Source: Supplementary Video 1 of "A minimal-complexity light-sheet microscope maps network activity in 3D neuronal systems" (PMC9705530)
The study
The authors build a light-sheet add-on for a standard inverted microscope, with a piezo stage moving the sample, and a software pipeline for extracting calcium signals in 3D. They test it on neuron cultures grown from mouse embryonic stem cells with a retina organoid protocol, imaged on day 12.

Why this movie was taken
It compares raw and processed data from one recording of spontaneous activity, with no stimulus described. Cells express the red calcium sensor R-GECO1.0 (561 nm excitation; brighter when calcium rises), shown in a dark-red to yellow-white scale. Upper left box, "Raw"; lower right box, "Processed" (bleach correction, Fourier filtering, motion correction, CaImAn extraction, and volume and variance filters, intended to isolate active neurons). Brightness scales may differ between boxes. 20x objective, 20 planes 3 µm apart, 5 volumes per second, 200 s recorded. Scale bar 50 µm; clock at lower right. The clock reads 0:03:15.800 in the first frame and 0:03:10.800 in the last, so follow the printed clock.

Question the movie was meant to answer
Where and when does the calcium signal change in the culture, and how do the raw and processed views compare?

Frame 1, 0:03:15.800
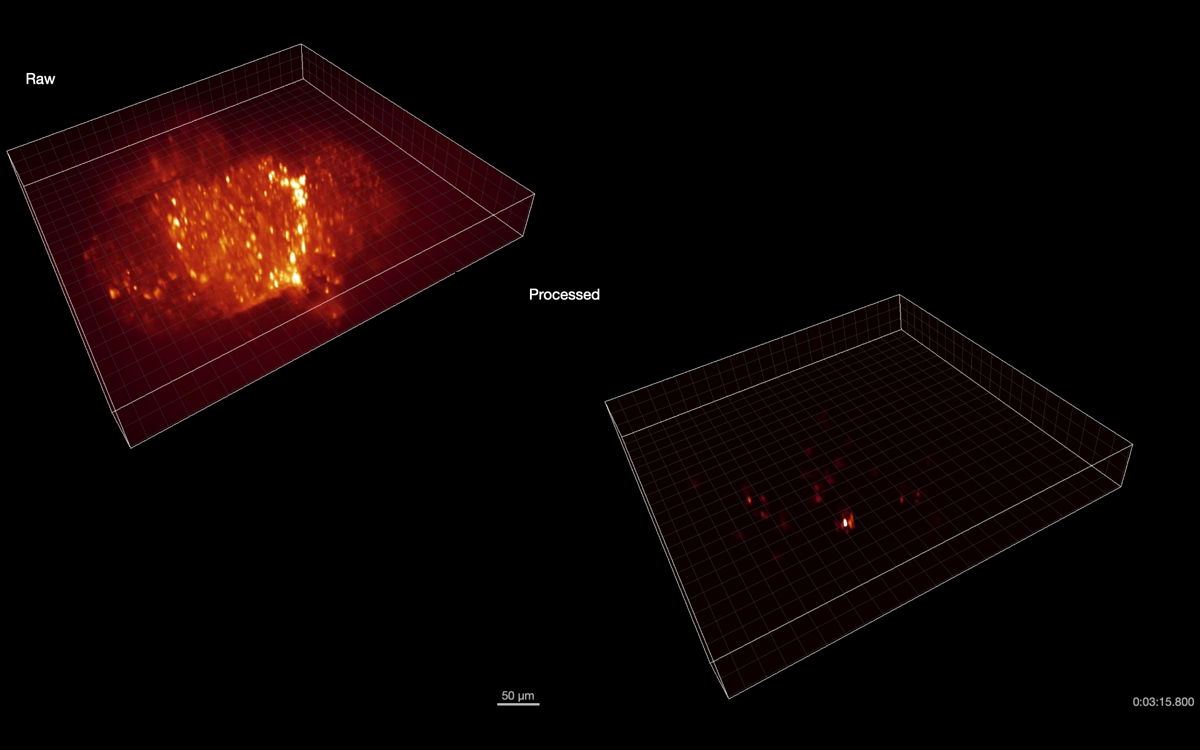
This culture is a thick cluster of cells that a retina organoid protocol has driven from mouse embryonic stem cells toward neurons. At day 12 it probably mixes dividing progenitors with young neurons. When a neuron depolarises, calcium enters through voltage-gated channels, sometimes boosted by release from internal stores, and pumps then clear it. R-GECO1.0 brightens as it binds that calcium and dims over roughly a second, so volumes taken every 0.2 s can follow transients but not single spikes. In the embryonic retina, immature neurons fire without light, at first partly through gap junctions. This recording asks which cells here are spontaneously active, and whether they act alone or together.

Now, nearly every part of the raw cluster glows, with a dense central mass, a rim of very bright cell bodies along one side and dimmer flanks. This steady glow mixes sensor expression, resting calcium and cell packing, so the bright rim need not be active. The processed view keeps only about a dozen spots, one strong. If the boxes share the same orientation, that cell lies inside the central mass near its front margin, not on the brightest rim. Activity therefore appears sparse, but one frame cannot show whether any cell's calcium is rising or falling.

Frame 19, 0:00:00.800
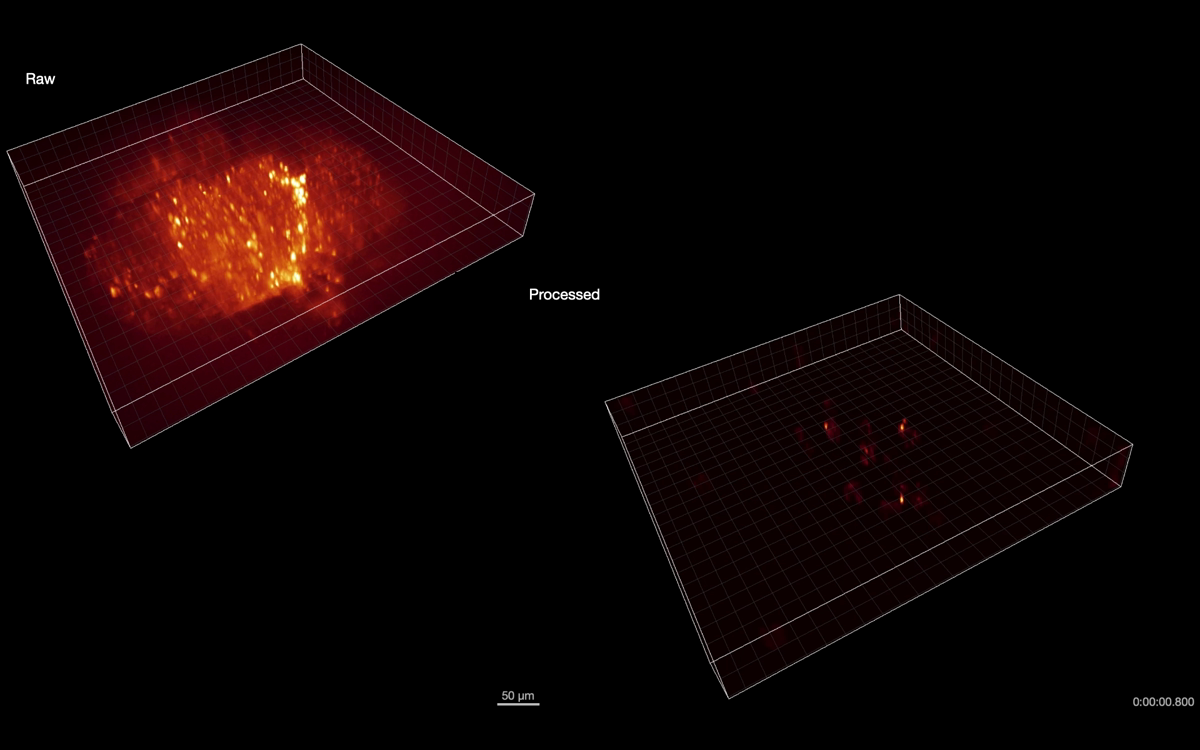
A different small set of neurons is active here, but this is not a few seconds of change: the clock ran to about 3:19.6, then restarted, so the processed view now shows the opening of the recording. In its last four seconds the strong cell held its signal with only a slight decline, and a spot touching it climbed steadily over about 3.5 s to roughly two thirds of that level, while the others flickered weakly. A plateau that long outlasts one R-GECO1.0 transient, so calcium is probably kept high by repeated firing or slow clearance. The touching spot could be a gap-junction-coupled neighbour, or another part of the same cell, though its slow climb beside a steady partner does not suggest strong coupling. Filtering near the end of a recording could also exaggerate both.

At the start, those cells are dark and three others lead, two mapping onto or near the bright rim. So rim cells can be active too. The raw cluster runs straight through the restart without a jump, so the two boxes are not showing the same moment, and a raw change cannot yet be matched to a processed one by clock time.

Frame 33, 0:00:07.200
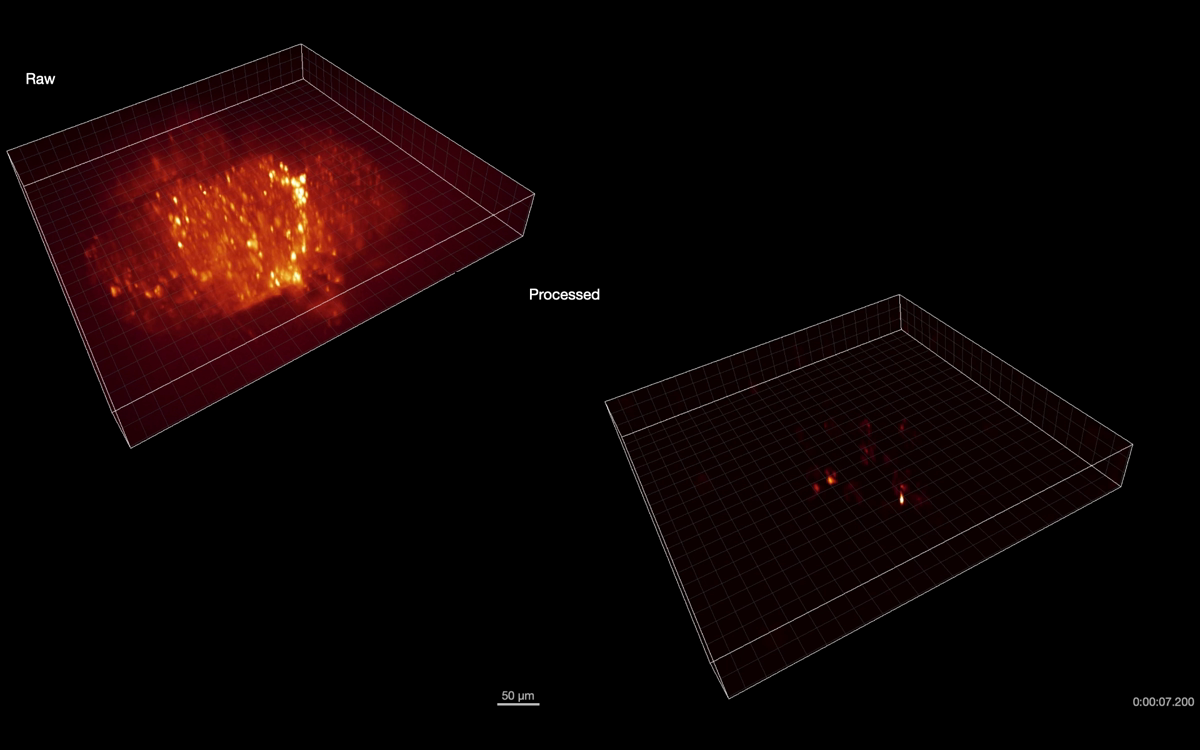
Individual cells are switching calcium on and off on their own schedules, not in a shared burst. In the processed view, one leading cell dims within about 1.5 s, roughly as a single R-GECO1.0 transient would, while a second fades over about 6 s. The third brightens until about 5 s and then holds. These last two both map onto the bright rim, so cells of one region move in opposite directions.

Inside the central mass, a previously dark cell rises by about 2 s and stays up, probably through repeated firing or slow clearance. A spot beside it, roughly 20 µm away, follows only near 7 s. That lag is too long for direct electrical coupling and far slower than embryonic retinal waves, which travel at about 180 µm per second (PMC9988258); ATP or IP3 signalling could explain it, as could chance.

The raw cluster is not silent either. A cell toward the back of the mass brightens there from about 4 s and has gained about half its resting signal by 7 s, at a place still dark in the processed view, which supports the two boxes being out of step.

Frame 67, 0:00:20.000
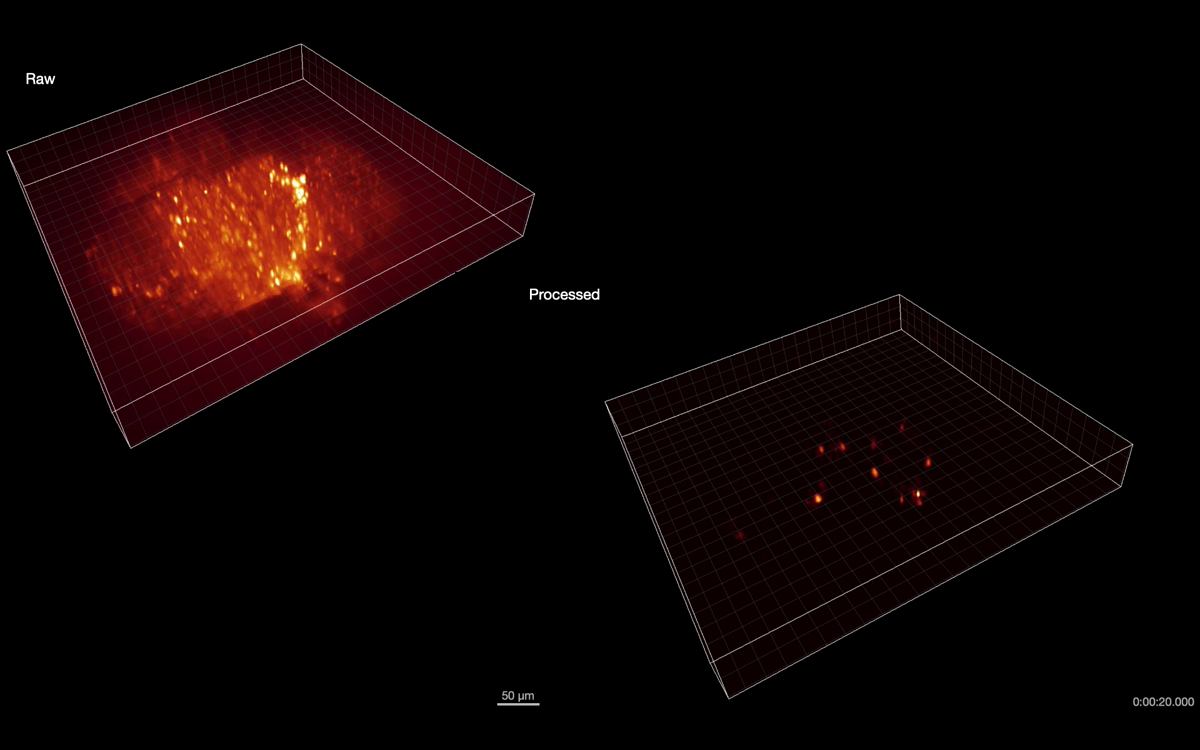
Activity keeps passing between small groups of cells over several seconds, with no shared burst. In the central mass, the late-starting neighbour brightens by about 10 s as its partner fades; both are faint by 14 s, when another cell roughly 15-20 µm away has switched on and then climbs. Farther back in the mass, a cell visible at 10 s gives way to an adjacent one that is strong by 14-16 s, then declines. Two more central-mass cells ramp up from about 12 s. The bright-rim cell holds until about 14 s and is weak by 20 s, while one cell just outside the rim lights up by 17 s and another near 19 s.

These local handovers would fit slow signalling, perhaps ATP or IP3, but with this many cells starting at different times, neighbours will sometimes follow each other by chance. Signals lasting 5-10 s would also fit progenitors: in other neural precursors, spontaneous calcium signals can run out of step with their neighbours (PMC3598966), so not every active cell need be a neuron.

The raw view shows the back-of-mass cell too, but about 7 s earlier and with a similar slow time course. The episode is therefore real and not stretched by filtering. Raw cells shift by only about 1 µm, arguing against movement as its cause.

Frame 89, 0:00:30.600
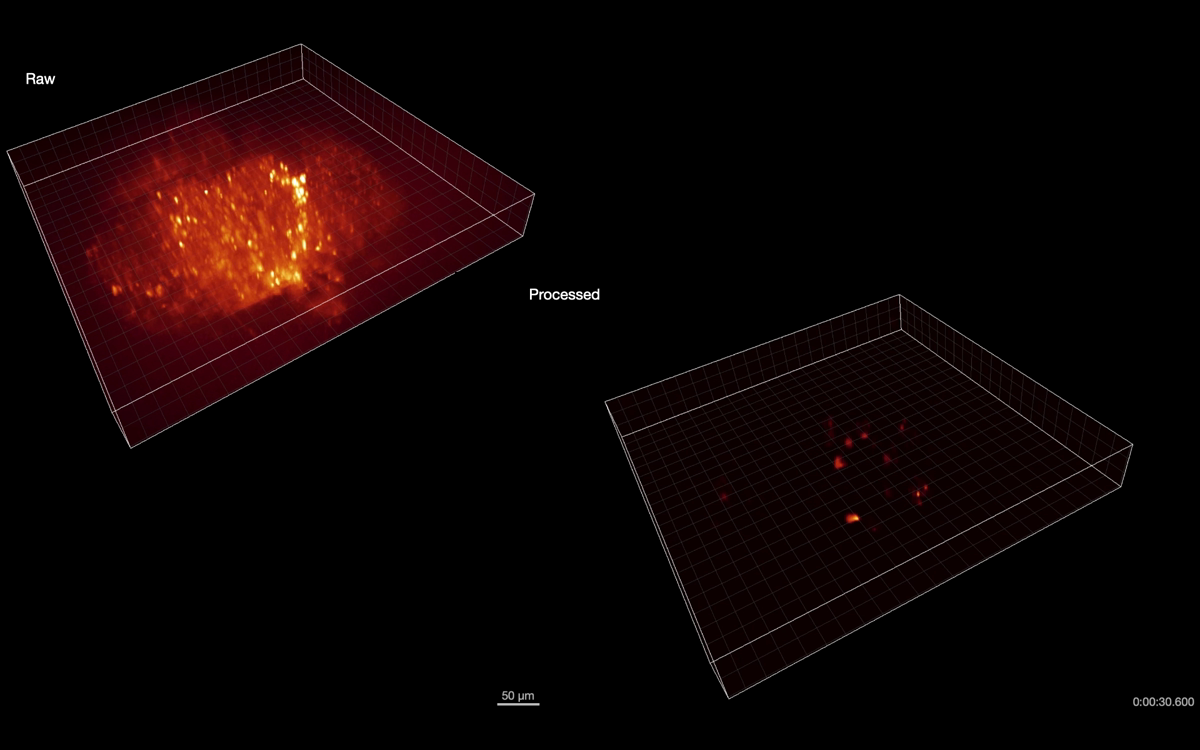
Small groups of cells keep taking turns, and several now build calcium slowly rather than spiking. Two neighbours in the central mass fade by about 23-24 s, while a third cell, about 20-25 µm away, rises from about 23 to 28 s and then holds. Another central-mass cell, strong at 20 s, is nearly dark by 26 s. Near the front margin, a cell appears at about 28 s and becomes the strongest by 30.6 s. At roughly 50 µm from the fading cell, it need not be a direct handover.

R-GECO1.0 can rise within a fraction of a second (PMC3586699), so calcium is probably accumulating through repeated firing or store release. Of two cells just outside the rim, one peaks near 22 s and is gone by 26 s. The other dips near 23 s, recovers by 24 s and weakens only by 30.6 s; this suggests renewed calcium entry or release rather than slow clearance alone. With onsets spread over seconds and no common burst, a culture-wide wave remains unsupported.

In the raw view, the front-margin cell brightens by about a third, again over several seconds but about 5 s earlier, so the slow rise is not just a product of filtering.

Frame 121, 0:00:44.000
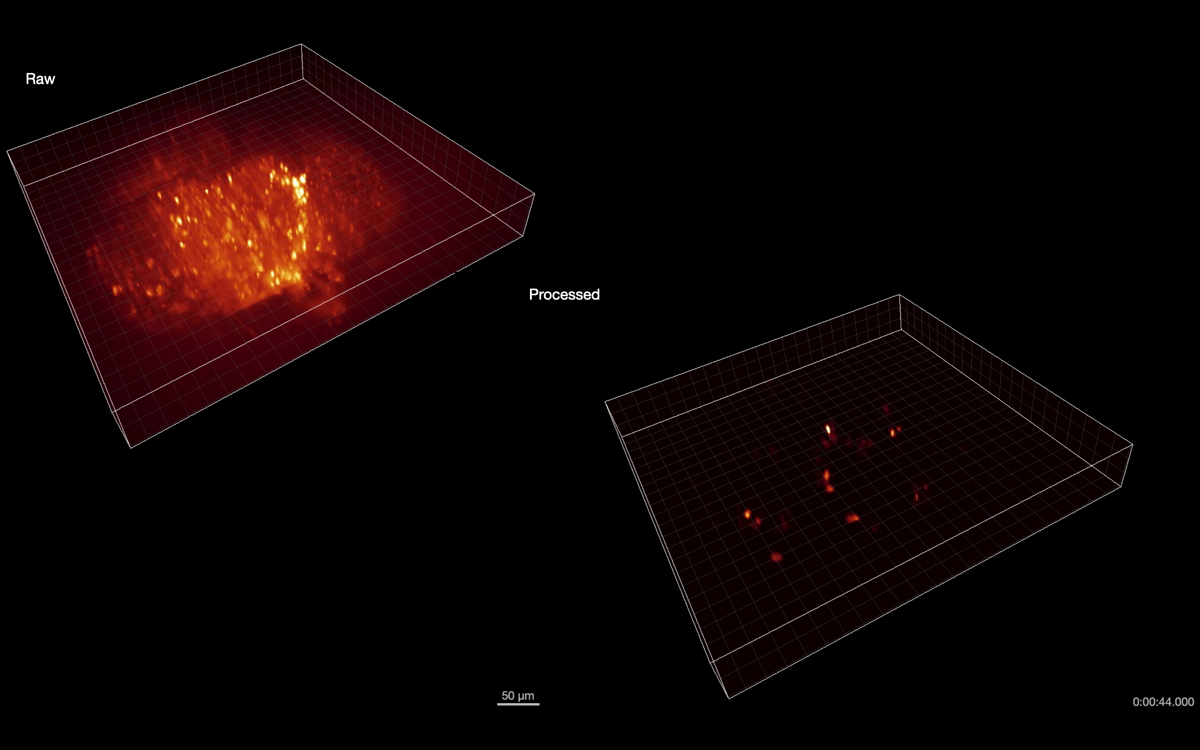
Calcium activity has now spread to the dim flank beside the central mass, where cells join in sequence rather than together. Two flank cells appear faintly near 33 s. A third, about 30 µm farther out than the nearer of them, appears by about 35 s and peaks near 42 s. A spot about 12-15 µm beyond it leads by 44 s as the third dims. That is only a few µm per second, far slower than retinal waves, and could reflect local ATP or IP3 signalling, though four staggered onsets could be chance.

In the central mass, one cell becomes strong by about 37 s and a touching spot follows near 39 s. Both then stay bright, so an alternating demixing error explains this pair poorly. Farther back, another cell switches on near 42 s and is brightest by 44 s.

The front-margin cell dims but remains lit after about 16 s, suggesting sustained calcium entry or release. A cell on the bright rim peaks, dips near 42 s and recovers, so it probably fired again.

The raw view shows this flank activity: the third cell brightens by about a third and the outer spot by well over half. Both rise within about 1-4 s of the processed view, so these episodes belong to the cells and not to the extraction.

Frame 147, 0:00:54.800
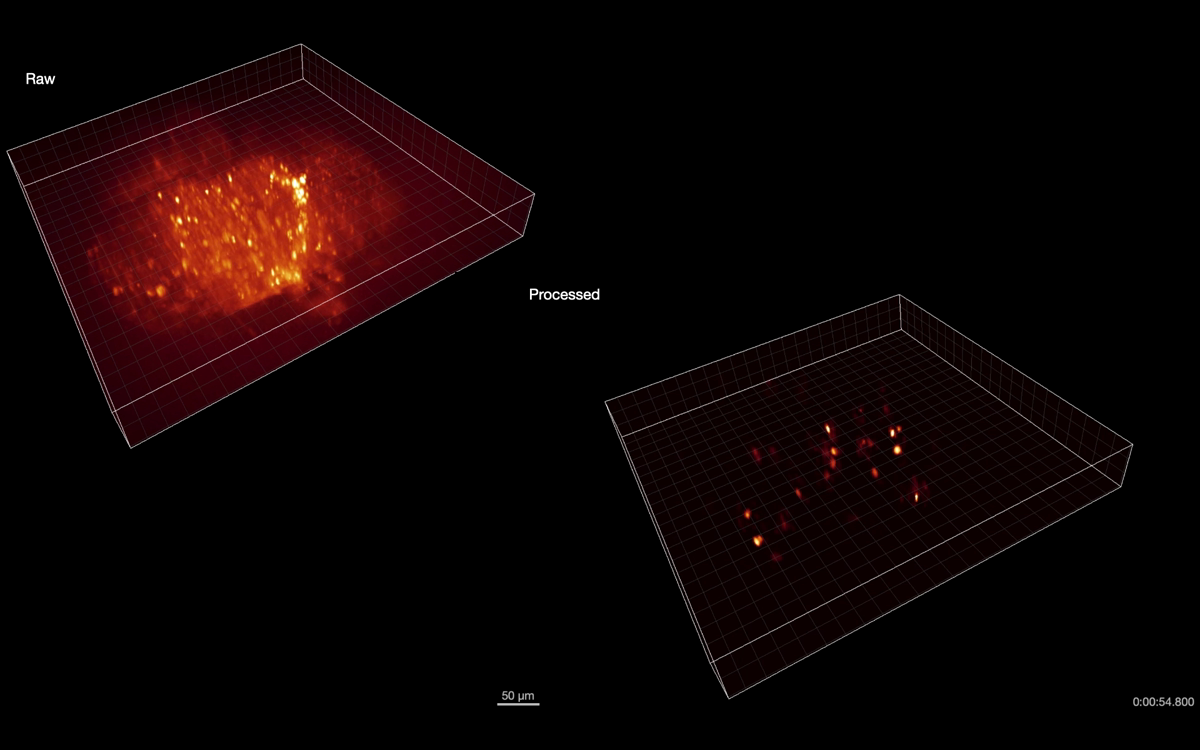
More cells now hold calcium high at the same time, as several regions recruit new cells while earlier ones stay lit. On the bright rim, one cell strengthens by 48 s. A neighbour about 20-30 µm away then appears near 49.4 s and is very bright by 52.8 s, while the first remains active. This overlap looks more like recruitment than handover. The lag of a few seconds is too slow for electrical coupling; ATP or IP3 signalling, a shared input or chance could explain it. A cell just outside the rim has already climbed by 49.4 s.

In the central mass, the touching pair fades while two cells behind it rise together from about 50 s. The front-margin cell shuts down by 48 s, ending its roughly 20 s episode. On the flank, a new cell appears by about 51.5 s and dominates by 54.8 s, but it lies between earlier active cells, which weakens the idea of a steady outward spread.

The two views now run nearly in step: one of the central-mass pair and the new flank cell both brighten in the raw view within about 2 s of the processed rise, so this crowding of activity is not created by the processing.

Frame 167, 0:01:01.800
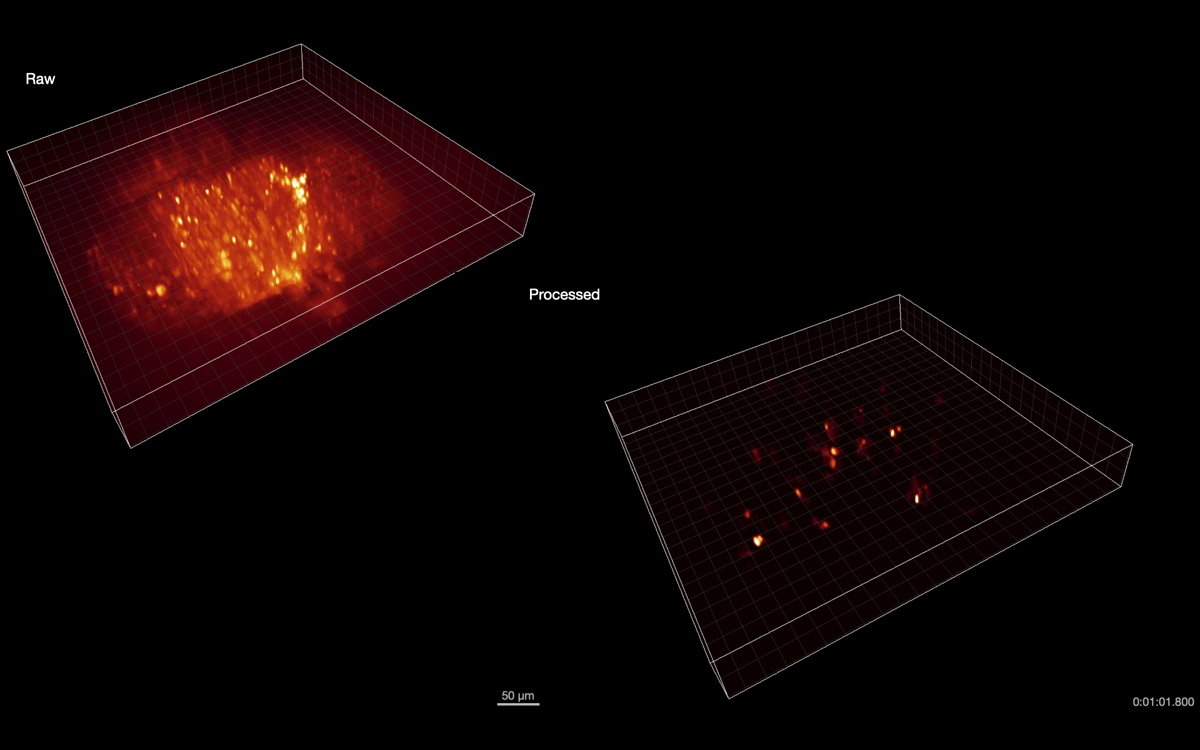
The rise in simultaneous activity was temporary: several cells now clear their calcium while others hold it high, so each cell seems to end its episode on its own schedule. On the bright rim, if the boxes align, the recruited neighbour fades from about 57 s and is nearly dark by 61.8 s, while the cell that preceded it stays bright. That decline takes several seconds, slower than a single R-GECO1.0 decay, so firing or store release probably tapers off. A weaker cell nearby shuts off by about 57 s.

Just outside the rim, one cell stays strong as a close neighbour brightens near 57 s and then weakens. Toward the front of the central mass, another cell appears by 57 s, strengthens by 59 s and holds, with no bright cell beside it to hand over activity. The dominant flank cell remains high for 7 s, suggesting sustained calcium entry or release; its matching raw spot also looks brighter, making a pure processing artefact less likely.

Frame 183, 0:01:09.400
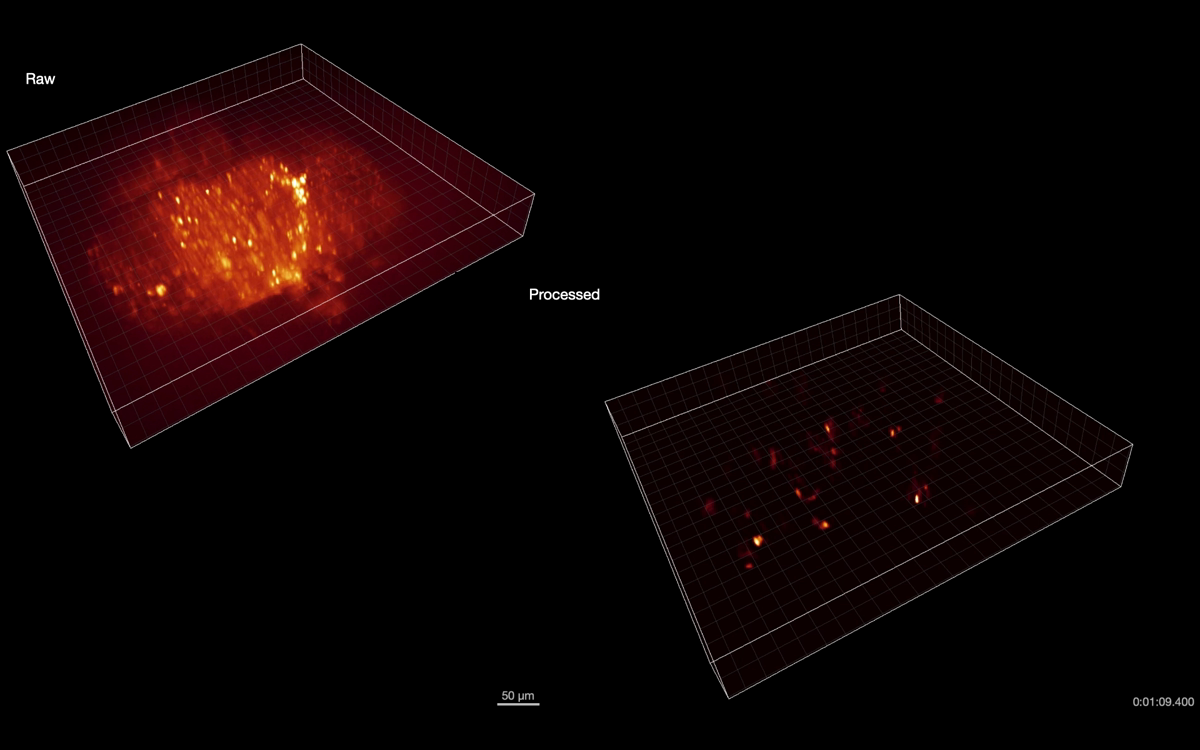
Calcium activity turns over again: older episodes in the central mass wind down as new ones start at its edges and on the flank, with no common onset. Two adjacent cells in the central mass, which had risen together, now fade together from about 63 s and are weak by 69.4 s, while the cell just behind them stays lit. Shared timing at both ends fits a coupled pair, or one cell split in two by extraction. On the bright rim, the long-active cell drops within 2 s, then partly recovers to a lower level, suggesting reduced rather than ended calcium entry or release.

A cell near the front margin nearly shuts off by 67-68 s, then brightens sharply by 69.4 s. Rising in roughly a second, it looks more like renewed firing or a regenerative store release than the slow ramps seen earlier.

The dominant flank cell has now stayed high for about 15 s. A cell roughly 30 µm away appears near 68 s and strengthens, but another faint flank cell appears farther off almost simultaneously, so spread from the dominant cell is only a guess.

The raw flank spot is close to twice its resting brightness near 68 s, and one of the central-mass pair also fades in the raw view by about 69 s.

